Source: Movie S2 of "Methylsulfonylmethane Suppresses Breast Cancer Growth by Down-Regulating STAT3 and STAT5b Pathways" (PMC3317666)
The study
The authors treat human breast cancer cell lines, and mice carrying tumours grown from one of them, with MSM, a small sulfur-containing compound found in foods, and test its effects on the cells and on STAT3 and STAT5b signalling.

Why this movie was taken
It is the treated half of a live-imaging pair. MDA-MB 231 cells (human, metastatic, triple-negative breast cancer line) were plated in DMEM and, after 24 h, the medium was replaced with DMEM containing 200 mM MSM. Movie S1 is the matching culture without MSM. Single panel, phase contrast, no fluorescent marker; grey levels come from the optics. The methods give 10 min series at 1 frame per 5 s, taken 0-120 min after adding the compound and every 24 h for up to four days, with medium changed every 24 h. Which time point this file shows, and whether that frame interval applies to it, is not stated. No clock, label or scale bar is visible in the two frames checked.

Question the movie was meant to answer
How do the cells behave in MSM, in shape, movement and contact with neighbours, compared with untreated cells?

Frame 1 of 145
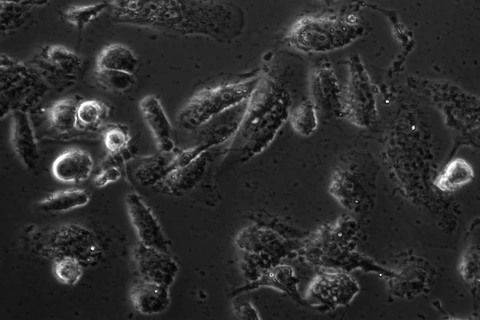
These are MDA-MB 231 cells, a mesenchymal-like breast cancer line known from other work to have little E-cadherin and strong vimentin expression. Such cells usually crawl singly: actin polymerisation pushes out a lamellipodium, integrin adhesions grip the substrate, and myosin II pulls the rear forward, so contacts with neighbours stay loose and brief. STAT3, often overactive in this line, supports survival, proliferation and motility. The experiment asks whether 200 mM MSM, which the authors test against STAT3 and STAT5b signalling, changes that shape, movement and contact; this unlabelled movie can show the behaviour but not the signalling.

The population is already sparse and very mixed. Some cells are spindle-shaped and a few are broadly spread, with nuclei and nucleoli visible in thin cytoplasm, so they still adhere well. Many others are densely granular with ragged margins, and several contain vesicles or vacuoles, which may reflect stress. Thin processes link some cells, either protrusions or retraction fibres left by withdrawing edges. The rounded, phase-bright cells have lost most of their spreading and could be mitotic, detaching or dying. One closely apposed pair, split by a straight bright boundary, may be recent daughters. Without motion, the time in MSM or the untreated culture, none of this can yet be credited to the compound.

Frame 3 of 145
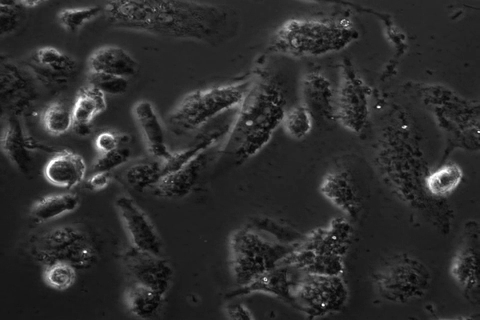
The cells are actively remodelling, so even this granular population still has working actomyosin and turns over its adhesions. In the lower cluster, one cell withdraws the long process that reached its right-hand neighbour, leaving that neighbour separate by this frame. Probably its adhesions released and myosin II contraction pulled the tail in, as in a crawling cell's rear, though a retreat under stress would look similar. Its cluster mates stay packed together.

Among the rounded cells, one bright sphere becomes elongated and irregular and parts from its neighbour, moving toward the possible daughter pair. This could be blebbing or an attempt to respread; no division is visible. The large round cell stays round, and the pair remains apposed.

Shape changes this large across the field suggest minutes between frames rather than 5 s. The whole-field shift is stage drift, not migration, and dimmer nucleoli may reflect focus.

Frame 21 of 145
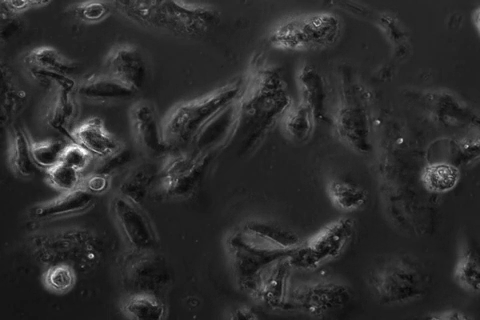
The large round cell is dividing, after an unusually long wait. A dark bar, probably the metaphase plate, crosses it from about frame 4 and is clearest at 8-10; the cell then stays round until a furrow, presumably actomyosin, pinches it into two phase-bright lobes at 20-21. The third body touching them is the tip of the spindle-shaped neighbour, which arrives at 19-20, so nothing here suggests a multipolar division. Respreading would show that the lobes are viable. Rounding lasts at least 19 images. In the untreated movie, which also holds 145 distinct images, eight divisions took about three to six images from rounding to furrowing. A checkpoint delay is possible, but one cell and an assumed equal frame interval cannot credit it to MSM.

The isolated round cell on the right is probably dying instead. Small blebs appear at frame 10, its bright rim collapses by 14, and a large, clear bleb swells to about frame 18 and persists, as expected when membrane detaches from a failing cortex and fluid enters.

Others remain motile: a slender cell stretches a kinked process to a rounded neighbour, which flattens, while the lower cluster thins and opens gaps. The possible daughter pair is loosening as one member becomes spindle-shaped.

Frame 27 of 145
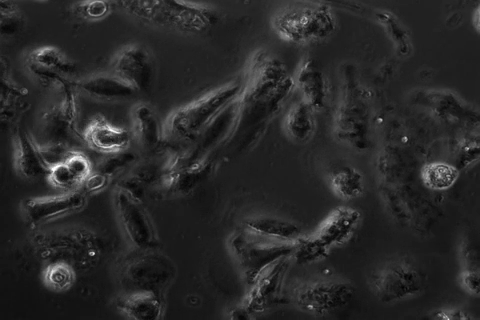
The divided cell is settling into two equal, phase-bright daughters. They crowd together at frames 24-25, with only a ragged, narrow cleft, and by 26-27 a clear boundary separates them again in a compact doublet. That fits completed or nearly completed cytokinesis before respreading, although a furrow that partly relaxed and re-formed could look similar. Two stable lobes also argue against violent apoptotic blebbing; respreading is still the test. The spindle cell alongside keeps a process tapering to the doublet.

Below the doublet, a slender cell widens one tip into a blunt, broad edge from about frame 23, probably an actin-driven lamellipodium. So protrusion persists in this medium. The bright cell above the doublet keeps reshaping without spreading, so its cortex is contractile but its adhesion seems weak.

The dying cell keeps its large clear bleb. The outline thins after about frame 23 but can still be followed at 27 around one side of the granular body, so the membrane has not visibly collapsed. A stretched, nearly empty membrane would give just such a weak edge.

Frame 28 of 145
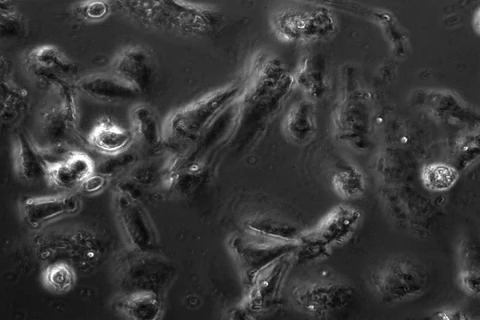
The doublet is losing its symmetry, possibly because the left daughter is starting to respread. After division, a cell normally relaxes its stiff, rounded cortex and rebuilds integrin adhesions. Here the left lobe gives up its smooth, bright rim on the lower side and takes a broader, less regular outline, and the cleft is less crisp. Its sister stays rounded, so any recovery is unequal. The whole field brightens by about a third in this frame, so halo strength alone cannot be trusted, but the left lobe loses rim relative to its sister. One frame is weak evidence, and renewed blebbing could look similar.

The slender cell below fits polarised crawling better. Its blunt front holds its two corners, probably adhesion sites, while the opposite end pulls in and rounds, as expected of myosin-driven rear retraction. The bright cell above fills its notch and becomes oval, again reshaping without clear spreading.

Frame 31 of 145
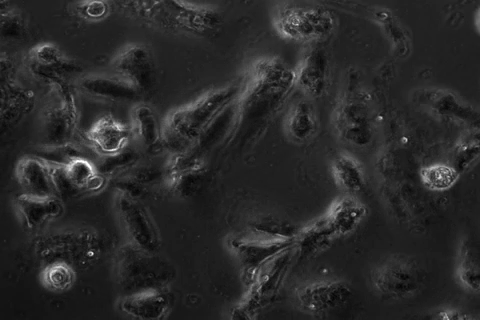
The left daughter has probably passed the respreading test. Its bright rim fades over frames 29 to 30, and by now it is a low, dark, angular body beside its sister, which stays domed with a bright crescent. A dying lobe would not be expected to flatten this way, so division is better supported, with unequal recovery of adhesion. The adjacent spindle cell overlaps this region, so the exact boundary is uncertain. That cell drops its long upper tail and rounds by frame 29, then elongates again, as if adhesions released and quickly re-formed.

The bright cell above now seems able to spread, contrary to my weak-adhesion reading: it flattens and pushes out a scalloped lower margin. The whole field returns to its usual brightness at this frame, which exaggerates the lost halo but cannot produce the new margin.

The slender cell is now clearly crawling: its two-cornered front advances while the rear follows faster, shortening the body. Adhesion, protrusion and contraction thus remain coupled in several cells in this medium.

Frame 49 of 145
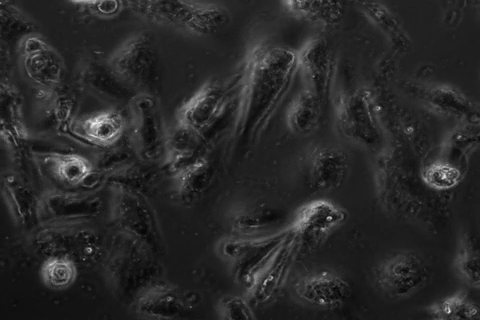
The cells keep pulling, letting go and re-forming contacts, but two phase-bright cells still fail to spread. The upper one cycles between compact dome and ruffled, wider outline, and is domed again now, so I was too quick to say it can spread: its flattening was transient. Probably its cortical contraction keeps outrunning its adhesion. The rounded daughter also stays domed, although a thin process now tapers from it. Its flattened sister is lost where the spindle cell overlaps it: from about frame 36 that cell slides down past the slender cell, then by 47-49 stretches away from it, while the slender cell stays at the left edge.

Above them, a cell draws up into an oval. Beside the upper bright cell, a broad cell region narrows by frame 37 into a branched strand whose straight arm reaches that cell and persists. The arm lies where the kinked process reached it at frames 20-24, so it is probably the same process, held at anchored points like a retraction fibre.

By contrast, the small cell above the lower cluster flattens into a broad, granular disc, showing that adhesion can still grow here. The cluster's lead cell contracts into a bright head while its trailing processes stay attached, suggesting tension. The dying and round lower-left cells barely change.

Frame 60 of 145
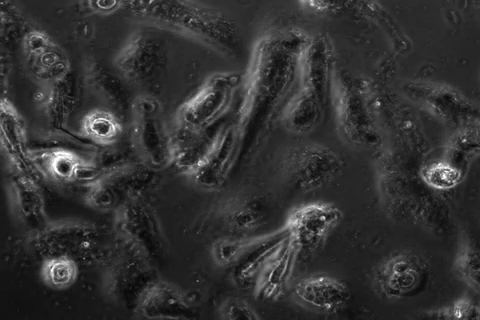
The upper bright cell is cycling between contraction and release without net spreading. It draws into a sphere by frame 53, shows a clear side bulge at 55 that is gone at 56, loosens into a ragged oval at 58 and is round again now. Probably its myosin-loaded cortex tears from the membrane, blebs, then reseals. This could be failed respreading or early dying. The rounded daughter below stays domed.

Migration continues nearby: the former spindle cell, now clear of the slender cell, shortens, shifts rightward by more than one rounded-cell diameter and arrives as a rounder body against its neighbour. The straight arm holds while the thin cell at its node widens, so it is probably that cell's anchored process.

The round cell at lower right develops large ringed vesicles, and those in the upper-left oval cell stand out more. Swollen endosomes or macropinosomes are plausible, but engulfed cells could look similar, and the movie alone cannot attribute them to MSM.

The dying cell keeps its clear bleb, whose thin outline shows better again and reaches farther round the granular body, so there is still no sign that it burst.

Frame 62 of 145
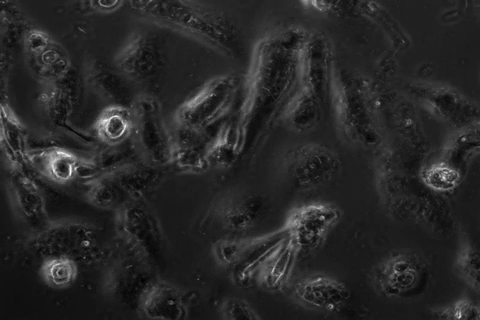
The central cluster shows a quick retraction. One elongated cell had a blunt, granular end reaching below its neighbours; it draws that end up in two steps, by frames 61 and 62, until it lies level with them, leaving bare substrate. Probably the adhesions under that end released and myosin II pulled it in, as in rear detachment during crawling. A retreat under stress would look the same, and nothing yet shows the cell's other end advancing. In the lower cluster, one trailing process also shortens at its tip while the head stays in place, which fits continuing tension.

The upper bright cell slides toward the slender cell on its right while staying round. Such movement without spreading fits weak adhesion, perhaps driven by an uneven cortical contraction or simply by a nudge. The straight arm stays put as this cell moves off, supporting its anchoring to the substrate rather than to the bright cell.

The rounded daughter becomes more oval and loses some halo, but the whole image dims, so respreading is not established. The dying and vesiculated cells hardly change.

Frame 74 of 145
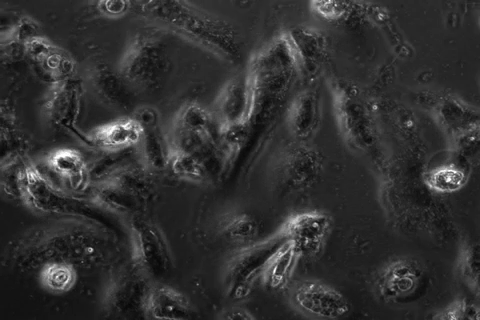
The cell at the left edge, probably the former slender crawler, is repolarising, which shows that adhesion, protrusion and contraction can still be redirected here. Its lower end pulls in between frames 68 and 72 while a dark body lengthens below the rounded daughter, and it now bends toward the elongated neighbour. Probably actin-driven protrusion follows a new axis as myosin II retracts the old end, although overlapping cells blur the tip.

The upper bright cell reaches the slender cell on its right, stretches into a smooth spindle at frame 72, then is lumpy and bright again by 74, so contact has not stabilised its spreading. The daughter stays domed. The loop at its lower margin is not a new bleb: it develops from the small ring-shaped body that has lain beside it since before division, probably an attached vesicle or cell fragment.

In the central cluster, the withdrawn end rises farther by frames 63-64, rounds into a granular head and stays there, so that retreat held. The dark process lengthening below belongs to the larger cell on its right. In the lower cluster, the leftmost foot is lost by about frame 72 and the fan narrows without the head advancing: tail release, but no net migration. The dying cell's large bleb remains outlined.

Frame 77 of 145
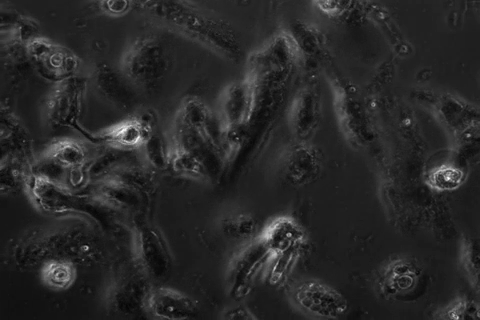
The lower cluster's head cell has lost its forward grip and recoiled toward its own trailing processes. Between frames 75 and 76 the head jumps back and rounds over the feet, which barely move, and the previous front is left as bare substrate. This abrupt step fits front adhesions failing under myosin II tension while the rear anchors hold, the reverse of productive crawling. It also strengthens my reading that the processes were under load.

The upper bright cell goes from smooth oval to sphere at 76, then to a teardrop whose tail lines up with the straight arm by 77. It may have gripped the arm or merely overlapped it. Either way the cycling continues without lasting spreading.

The rounded daughter steadily loses its bright rim and takes a lower, less regular outline. Overall brightness drops after frame 74, but the round lower-left cell keeps its halo, so partial flattening is likelier. The attached looped body stays at the daughter's lower margin, unlike a bleb, which normally retracts.

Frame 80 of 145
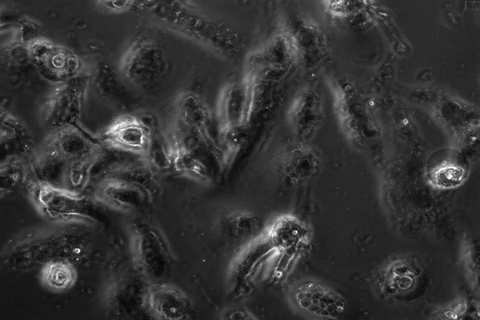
The long-rounded daughter has now respread, completing what looked only partial before. Its bright rim breaks up by frame 78, and by 79 to 80 it is a broad, thin, granular cell around a dark central region, probably the nucleus. The loss is already clear at 78, before the whole field brightens at 79-80, and the neighbouring bright cell keeps its halo, so neither brightness nor focus explains it. Probably the cortex relaxed as integrin adhesions and actin-driven spreading took hold, so adhesion can still recover here, though late. The attached looped body persists at its lower margin.

The upper bright cell still cycles: it broadens along a flat lower edge at 78, contracts into a bright, angular dome at 79, then tapers again toward the straight arm. That repeated alignment makes attachment there more plausible, but spreading still does not last.

Below them, an elongated cell draws up into a clearer, thicker oval, suggesting contraction. The lower cluster's recoiled head has not regained its front. The dying cell's large bleb stays sharply outlined.

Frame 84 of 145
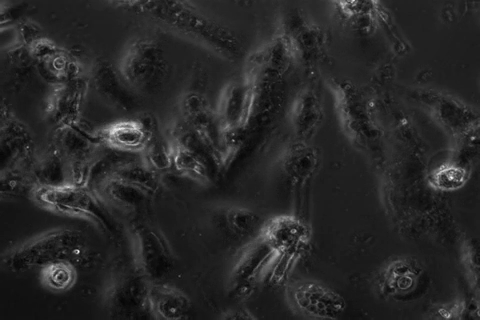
The upper bright cell runs another cycle of stretching and recoil, and the straight arm now looks mechanically linked to it. The cell tapers into a teardrop toward the arm at frames 81 to 82, then draws into a compact oval by 84. The arm's free end stays against it and becomes hooked, suggesting attachment rather than mere overlap, though still without lasting spreading.

Below, the blunt, bright-edged elongated cell slims, sharpens its left end and keeps a curved tail on the other side. Actomyosin is probably reshaping it along one axis while both ends still grip; there is little net travel. The respread daughter stays flat, so its adhesion has held for now, while the looped body attached to it narrows. The neighbouring oval looks less haloed, but the whole field dims after frame 80, so relaxation is not established.

Parallel strands between the small disc-shaped cell and the lower cluster's head become clearer as the disc narrows. They are probably retraction fibres, although new protrusions could look similar. The head has not recovered its front.

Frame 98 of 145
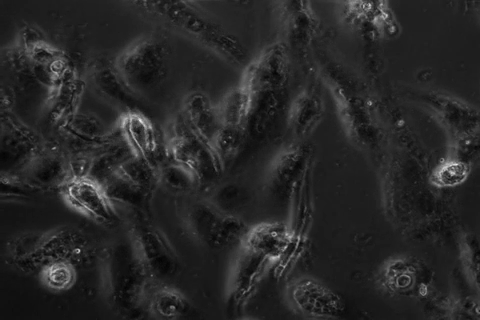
The upper bright cell is re-aiming its contraction cycle, so its cortex can still break symmetry even though its spreading does not last. It stretches along the straight arm at frame 86, rounds with a side bulge at 91, then elongates almost at right angles by 96. The arm reaches farther as the cell shifts, supporting a mechanical link, but by 98 the cell has moved off that line and may have let go.

The blunt elongated cell has released its left grip after 89 and shortened toward its curved tail. Myosin-driven rear retraction is likely, giving real net travel.

Strands from the former disc cell now cross the lower cluster's head and run into its right-hand feet. Some feet I assigned to the head probably belong to that upper cell. To the head's left, a small cell becomes a broad, granular body, consistent with spreading.

At the top right, a cell loses its long process between 96 and 98 and becomes lobed: sudden retraction with blebbing, or early death.

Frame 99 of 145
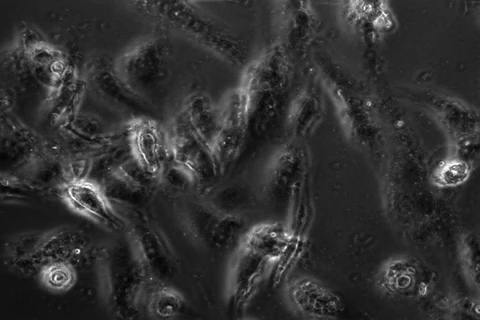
The upper bright cell pulls its rounded upper end down toward its lower tip, so its contraction now follows the new axis rather than the straight arm. Its open, hairpin-like outline narrows into a compact spindle with a small bright knob at the lower end, and a ragged margin is left behind at the top. Probably adhesions at the upper end slipped as myosin II contracted the cortex. The knob could be a bleb or a gathered process. Faint strands still run from the arm toward that ragged margin, so full release is less certain than I suggested.

The blunt elongated cell extends its lower right end into a longer, sharper taper, while its rounded rear advances little. That suggests renewed protrusion, or stretching along a held tip, rather than another step of net travel.

The top right cell stays lobed and slightly more compact, with no respreading that would favour recovery over early death.

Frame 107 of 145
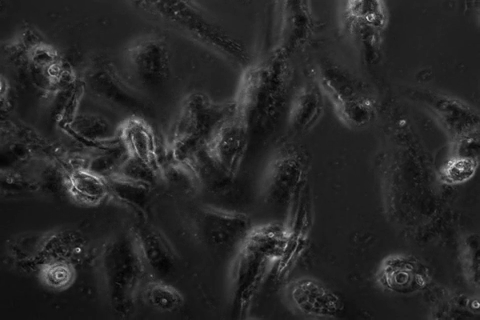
The blunt elongated cell loses most of its taper and recoils into an oval. It is still teardrop-shaped at frame 103, rounds at 104 and stays compact, leaving a thin curved thread toward its former lower right tip. Probably myosin II pulled the body back while a few adhesions held that thread as a retraction fibre. The sharper taper I called possible renewed protrusion was therefore more likely stretch along a held tip.

The upper bright cell cycles again: it rounds with an apical bulge at 102, loosens into a broader outline at 103 to 104, then tightens and tapers downward. The straight arm still reaches its flank, so I doubt it had let go.

The top right cell takes its side lobe back into a rounder body by about frame 105, but it stays phase-bright and granular. The tapering stalk beneath it was already there, and it shortens rather than spreads. This argues against rapid disintegration, yet it is not recovery, and early death remains possible. Below it, the long spindle cell withdraws its lower end into a blunt tip over bare substrate, another adhesion release. The dying cell changes little.

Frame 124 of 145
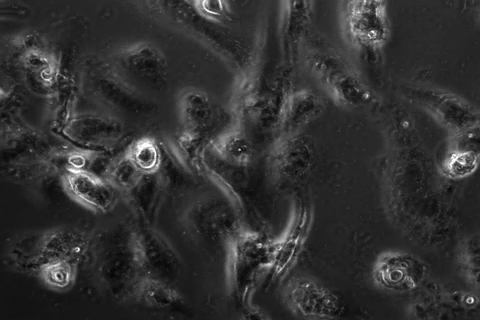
A cell in the central cluster is now bridged to the lower one, so long-range contacts can still form here. The link appears abruptly: through frame 116 the small cell beside the lower head has a bright, arched edge near a short process from the cluster, and at 117 that edge straightens into line with the process and stays so. Probably the process extended by actin assembly, touched an existing margin of the small cell, and the joined pair was pulled taut; which cell supplied more is unclear. The small cell, the disc cell above the lower cluster and the small oval cell at the bottom all look flatter and less haloed, suggesting stronger adhesion.

The upper bright cell instead rounds at 110, elongates by 118, draws out a tail at 121 and recoils into its smoothest sphere at 124. The straight arm now ends short of it, so the link has probably failed. Mitotic rounding is possible, but so is another contraction.

The blunt elongated cell stretches again and loses its curved thread. The ring-shaped body, once looped against the respread daughter, closes and rounds up beside it; having lasted almost the whole movie, it is more likely a fragment or shed vesicle than a fresh bleb.

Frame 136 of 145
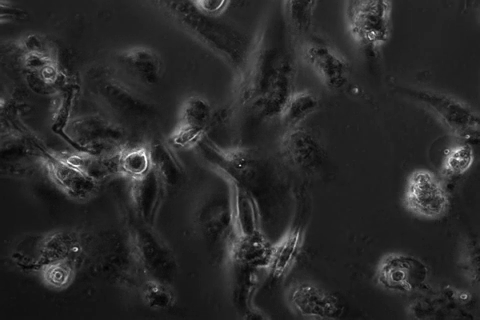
The large, thin cell on the right abruptly loses its hold on the substrate. It is still broadly spread at frame 134, but by 136 its area is bare and a compact, granular, phase-bright body sits beside the dying cell. After slow reshaping elsewhere, such a fast collapse suggests that adhesions failed almost together under actomyosin tension. The lumpy surface favours stress or early death with blebbing over mitotic rounding, which usually gives a smoother sphere, but recovery or division remains possible. One cell cannot be credited to MSM.

The upper bright cell loosens at 126, rounds at 128, distorts at 132 and rounds again, favouring continued contraction cycles over the mitotic rounding I considered.

The cluster-to-cluster bridge still holds, but its lower part opens into parallel strands, while its upper end also links to the neighbouring cell on its right. By 134 a bright-edged fold gathers beside that end, probably a retracting protrusion. The blunt elongated cell loses its halo and looks flatter, suggesting partial respreading.

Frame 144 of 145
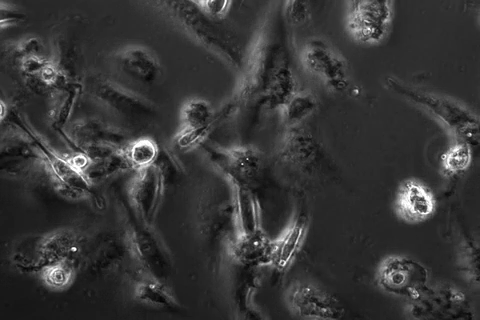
The collapsed cell on the right keeps shrinking instead of regripping. Its broad granular body condenses by frame 139 into a smaller, bright, angular mass around a dark core, and by 144 its bright area is about 20% below its frame 137-138 size. Continued compaction without a smooth outline favours early death over mitotic rounding, though no fragmentation is visible and a stress contraction remains possible.

Its neighbours are still protrusive. A thin process with a looped tip appears over bare substrate beyond the blunt elongated cell, faint at 141 and clear by 143. A straight, dark process from the left edge has thickened along this cell's upper margin, so the tip could belong to either cell, and the apparent long spindle is probably two overlapping cells. The small oval cell at the bottom also draws out into a taper by 143 to 144.

The upper bright cell leans into an oval at 137 and 140, then becomes a smooth sphere from 141, so its contraction still wins over spreading.

The cluster-to-cluster bridge gains a second upper attachment. Its outer strand still curves, more faintly, toward the original cluster cell, while a dark link forms by 142-144 between that cell's fold and the neighbour on its right. The fold narrows, as expected of a retracting process.

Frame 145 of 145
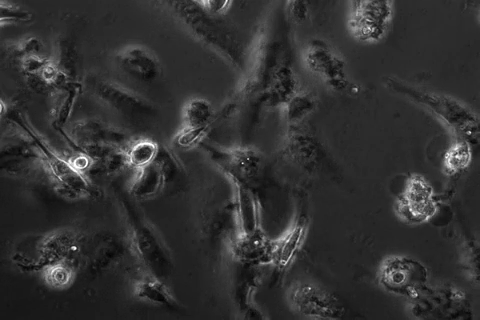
The collapsed cell on the right is now almost certainly dying, and its membrane is probably failing. Within one frame interval it loses most of its bright halo, swells into a coarse granular body and balloons out large, clear, nearly empty blebs on opposite sides. Its neighbours keep their halos, so focus cannot explain this. Probably the membrane tore from a failing cortex and water entered as ion control was lost, diluting the cytoplasm. The earlier dying cell went the same way, from bright and rounded to granular with clear blebs, so both may follow one lytic course. In other work, MDA-MB-231 cells blow similar bubbles when caspase-3 cleaves gasdermin E, turning apoptosis into secondary necrosis (PMC8297466), but primary necrosis is not excluded. Division and recovery are now very unlikely.

Elsewhere, contraction still works: the looped process beyond the blunt elongated cell is withdrawn, so that extension was brief, and the body below the upper bright cell pulls in its lower end and rounds. The bright cell tilts into an oval, still unspread. The cluster-to-cluster bridge holds. Frames sampled across the untreated movie show no comparable clear bleb, but two deaths in one field cannot establish that MSM causes them.

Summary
These breast cancer cells move by coupling actin protrusion, substrate adhesion and myosin II contraction, a mechanism known from other work and inferred here from shape. At frame 1 the population was already mixed: spread, spindle-shaped, granular, vacuolated and rounded. One round cell, with a probable metaphase plate at frames 4-12, divided at 20-21 after at least 19 frames of rounding. One daughter probably flattened by 31; the other respread only by 77-80. A slender cell crawled at 23-31 and a spindle cell travelled at 49-60, while the upper bright cell cycled to the end between contraction and brief stretching, without lasting spreading. The lower cluster's head lost its front and recoiled at 75-76, and a bridge joined it to the central cluster from 117. One round cell blebbed from frame 10 and kept a large clear bleb to the end. A broad, thin cell collapsed at 134-136 and ballooned clear blebs at 145, almost certainly dying. Frames are the only safe clock. Untreated divisions take three to six distinct images, impossible at 5 s, so the interval is minutes.

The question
The pair answers partly. Movie S1 shows a denser, mostly spindle-shaped culture; its 691 frames hold 145 distinct images, as many as here, so the two probably share a schedule. On that assumption, treated cells show about 40% less apparent motion per image, and one division in 145 images, against at least eight in the first 49 untreated ones. Treated movement is mostly stretch, release and recoil (75-77, 81-84, 103-107), though crawling and the late bridge show that adhesion and protrusion still work. Rounded cells and probable deaths occur in both, but clear ballooned blebs were seen only with MSM. The lower density fits fewer divisions or lost cells, but may predate treatment. With one field each and unknown exposure time, MSM as the cause remains unproven, and STAT signalling is not shown.

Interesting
1. The upper bright cell repeatedly contracts, blebs and stretches without staying spread. Cortical tension may outrun adhesion. STAT5b knockdown slows MDA-MB-231 migration and gives contractile, unstable protrusions in another breast cancer line (PMC2750113), so a STAT5b link is worth testing; it is a guess. Image paxillin and myosin II, restore STAT5b, and lower tension with a ROCK inhibitor.

2. Two cells pass from bright and rounded to granular with large clear blebs, fast in the second (144-145). Gasdermin E-driven secondary necrosis is known in this line (PMC8297466); osmotic stress from 200 mM solute is another possibility. Lytic death is likely, its route uncertain. Add annexin V, propidium iodide, a caspase inhibitor and an osmolarity-matched control.

3. The one mitosis rounds for at least 19 images, against three to six in untreated cells, and one daughter stays round for nearly 60 more. MSM might delay anaphase and respreading. Confidence is low: one cell, overlapping neighbours and an assumed equal interval. Track H2B-labelled divisions with and without MSM.

